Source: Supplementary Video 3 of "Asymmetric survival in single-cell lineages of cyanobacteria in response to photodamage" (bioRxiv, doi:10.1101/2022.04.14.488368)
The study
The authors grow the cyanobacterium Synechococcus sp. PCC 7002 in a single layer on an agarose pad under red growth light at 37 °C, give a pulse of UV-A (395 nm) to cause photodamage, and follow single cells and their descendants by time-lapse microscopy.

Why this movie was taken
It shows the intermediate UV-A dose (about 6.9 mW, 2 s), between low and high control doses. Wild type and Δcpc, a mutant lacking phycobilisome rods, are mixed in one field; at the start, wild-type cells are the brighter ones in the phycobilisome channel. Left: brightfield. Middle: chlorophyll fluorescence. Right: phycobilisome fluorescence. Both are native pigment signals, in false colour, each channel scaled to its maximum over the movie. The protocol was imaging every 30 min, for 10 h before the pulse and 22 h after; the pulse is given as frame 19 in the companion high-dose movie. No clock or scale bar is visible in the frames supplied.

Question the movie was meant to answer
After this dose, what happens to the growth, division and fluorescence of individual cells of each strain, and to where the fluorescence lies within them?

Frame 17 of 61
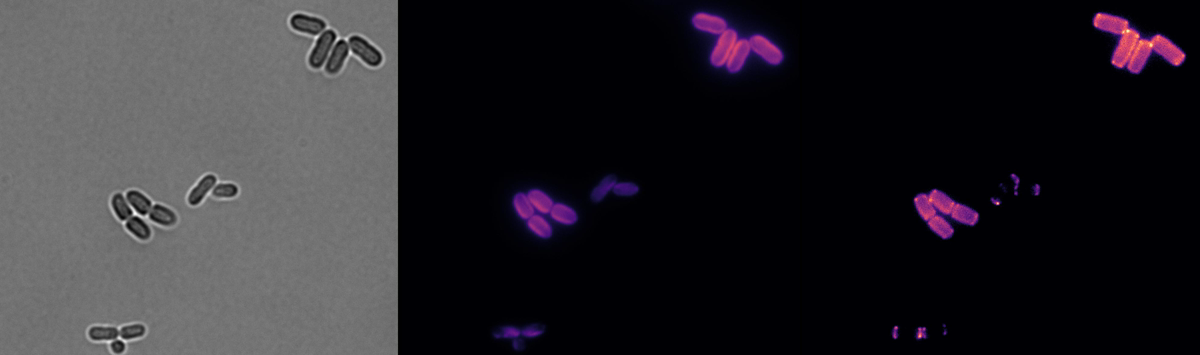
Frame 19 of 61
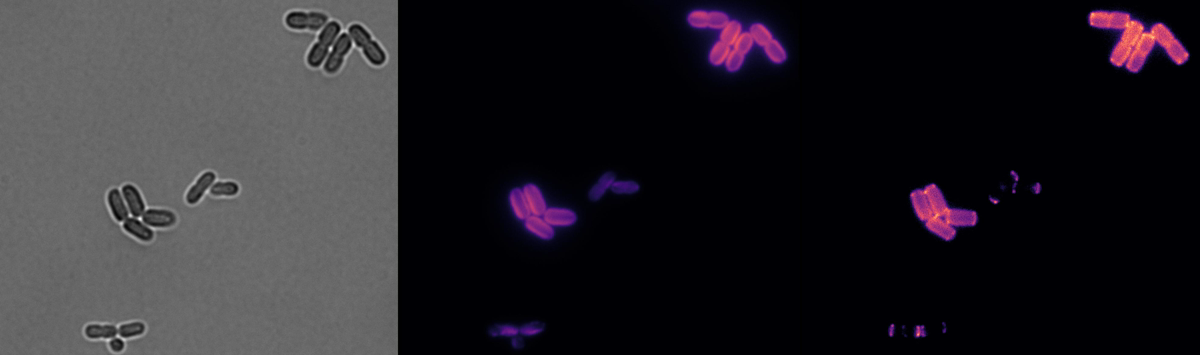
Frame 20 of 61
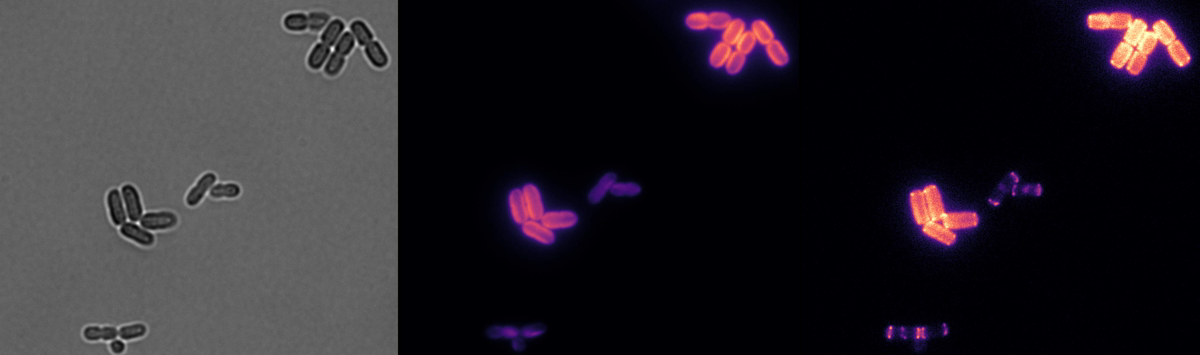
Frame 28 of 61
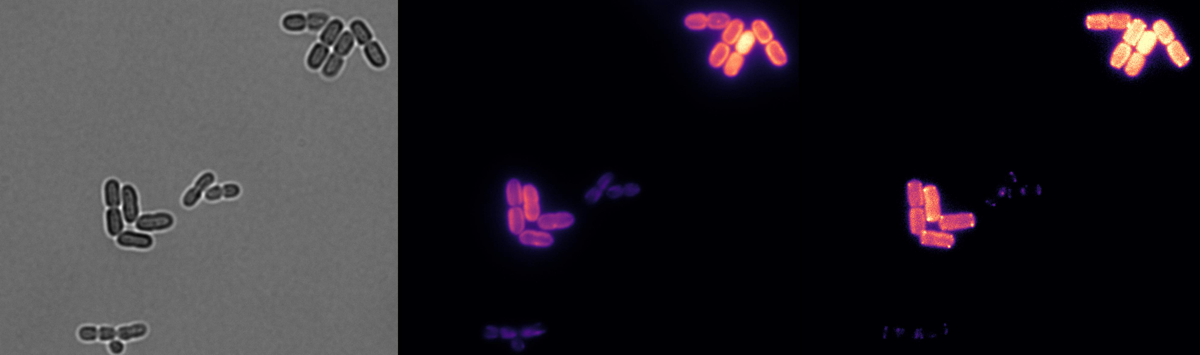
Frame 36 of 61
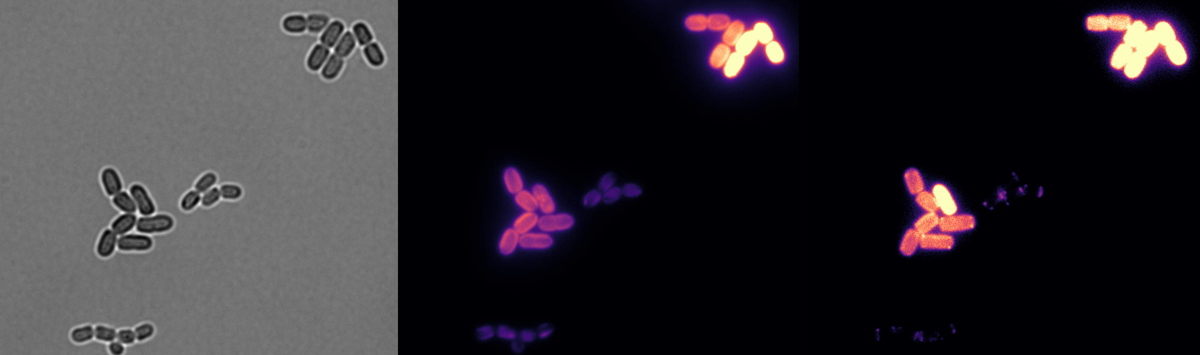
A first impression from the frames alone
The surviving cell divides almost on schedule, so it may have been barely damaged rather than slowly repaired. The smaller lineage finishes dividing near frame 16 and the survivor divides near frame 26. Its descendants divide near frames 34-35, 43-44 and 52-54. The larger lineage took roughly 8-9 frames per cycle before the pulse. The survivor therefore loses only about a frame or two, while its sisters never grow again. Inference: fate looks close to all-or-none, as if set by a threshold between damage and repair soon after the pulse, instead of a graded delay. The notes favour durable repair, but near-escape from damage fits as well.

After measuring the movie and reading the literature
Survivor stops about an hour, then regrows
In the one four-cell colony with a survivor, all four cyanobacteria stopped lengthening after a medium UV-A pulse; about an hour later one of the four resumed at nearly its former speed, so its small division delay hides a complete but brief arrest and does not show that it escaped harm.

What cannot be settled comes first: this rests on one surviving cell, no per-cell measure of photosystem damage exists in these files, and no second intermediate-dose field is available. Cause is untested.

The first reader's division times are right. The survivor constricts at frame 25, is split by 26, and its descendants divide about every 8-9 frames; the paper draws it as branch D of Fig. 3b. The final delay is about 2.3 frames.

The inference that it was barely damaged fails on the length curve. The cell elongates at 0.083 per frame until frame 20, measures 34.9, 35.1 and 35.3 px at frames 20-22, then resumes at 0.070; its daughters keep 0.072. All four cells of the colony stop at the same frame and one of four resumes; the other three are flat or creep by under 0.3% per frame. Eight of eight cells in the neighbouring colony stay flat. The pause holds at four thresholds and is absent in the low-dose field.

Fluorescence leans the same way but less firmly. The immediate jump is no smaller in the survivor than in its relatives (chlorophyll 1.31 against 1.27-1.32), and by frame 22 its two signals have fallen further than in any of the other eleven WT cells. Against this, sister C is close behind, the chlorophyll difference reverses by frames 24-25, and low-dose cells show little phycobilisome fall over those frames. So equal injury with different recovery is an inference, about 55%.

Early, nearly all-or-none fate in wild type is supported by Fig. 3d (139 lineages, two classes, a few apparently late) and by the narrow mixed band of ED Table 1 (6 of 35 conditions), both already in the paper. It does not extend to Δcpc here: one of two groups stalls for five frames and returns gradually to half speed; the other, cut by the picture edge, slows without fully stopping.

The paper plots the timings and classes but, in the text read, does not mention the survivor's pause. Its Fig. 3b dashed line near 12 h makes the division look 1 h after the pulse; the pixels give about 3 h.

Near-universal stall with minority recovery is known in single E. coli under peroxide (PMC10935545), as is immediate arrest with abrupt recovery and a failure threshold in bulk (PMC6698664). This is a new case of a known kind. The decisive test is the pause-length distribution in the authors' existing tracks.

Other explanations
1. Barely damaged / just below a damage threshold: about 25%. For: short total delay, near-normal rate afterwards; the fluorescence jump is only a proxy. Against: growth drops to about 6% of its prior rate for two frames, unlike low dose.

2. Damage-repair threshold giving all-or-none fate in WT: compatible with the best explanation, about 55%. For: two classes in Fig. 3d (139 lineages) and a narrow mixed-outcome band in ED Table 1 (6 of 35 conditions, between 10 all-grow and 19 all-stop). Against: a small Fig. 3d group seems to resume only after hours; the classes were coloured by a final-length cut-off; lineages sharing ancestors are not independent. Not a rule for Δcpc: the middle group (1 of 2) is flat for 5 frames (-0.001/frame) then 0.011 and 0.026 against 0.053 before. The other group (2 of 2) slows without fully stopping (0.006 against 0.025, then 0.014), but touches the picture edge.

3. Pre-pulse difference: about 30% as a contributing cause. D grew fastest (0.083 against 0.066-0.073) with the lowest phycobilisome signal (84 against 90-104); n = 4.

4. Cell-cycle stage: weak; the four were 31.7-33.0 px at frame 19, though the eight-cell group was finishing division.

5. Imaging artefact: under 5% (low-dose control, thresholds).

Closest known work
Nearest: PMC10935545 (opened): E. coli single cells; a sudden 1 h pulse of 500 µM H2O2 stalled 99% of mother cells and only 13% later recovered. Same: near-universal stall, minority recovers. Differs: organism, stress, microfluidics; survival tied to gradual adaptation and cell-cell protection.
PMC6698664 (opened): E. coli bulk culture in H2O2 stops at once, then recovers full rate after a dose-dependent lag (5-90 min), with failure at about 6 mM. Same: immediate stop, lag, abrupt return, failure threshold. Differs: bulk; the split is between doses, not sisters.
PMC11417400 (abstract only): UVA growth delay in E. coli linked to tRNA 4-thiouridine; mechanism not tested here.
PMC8393233 (abstract only): phases of high-light response in Synechocystis thylakoids; no lineage fate in the abstract.
Left as new: the brief complete stop of a surviving cyanobacterial cell beside arrested sisters after UV-A, measured in one cell. No other paper on this was found.

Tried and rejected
Automatic splitting cut single cells in some frames; pieces were merged by position and C+D rechecked unsplit. Inferno, plasma and hot maps fitted worse than magma (residual 29, 34, 109 against 6). Pre-pulse phycobilisome signal as predictor of time to death: suggestive order A, B, C, D, but in the eight-cell group the dimmest cell (91) surges early at frame 33, and neighbour light confounds it; not claimed. The earlier claim that Δcpc slows uniformly was narrowed after the second group did not fully stop. High-dose areas were not used for fine timing (focus).

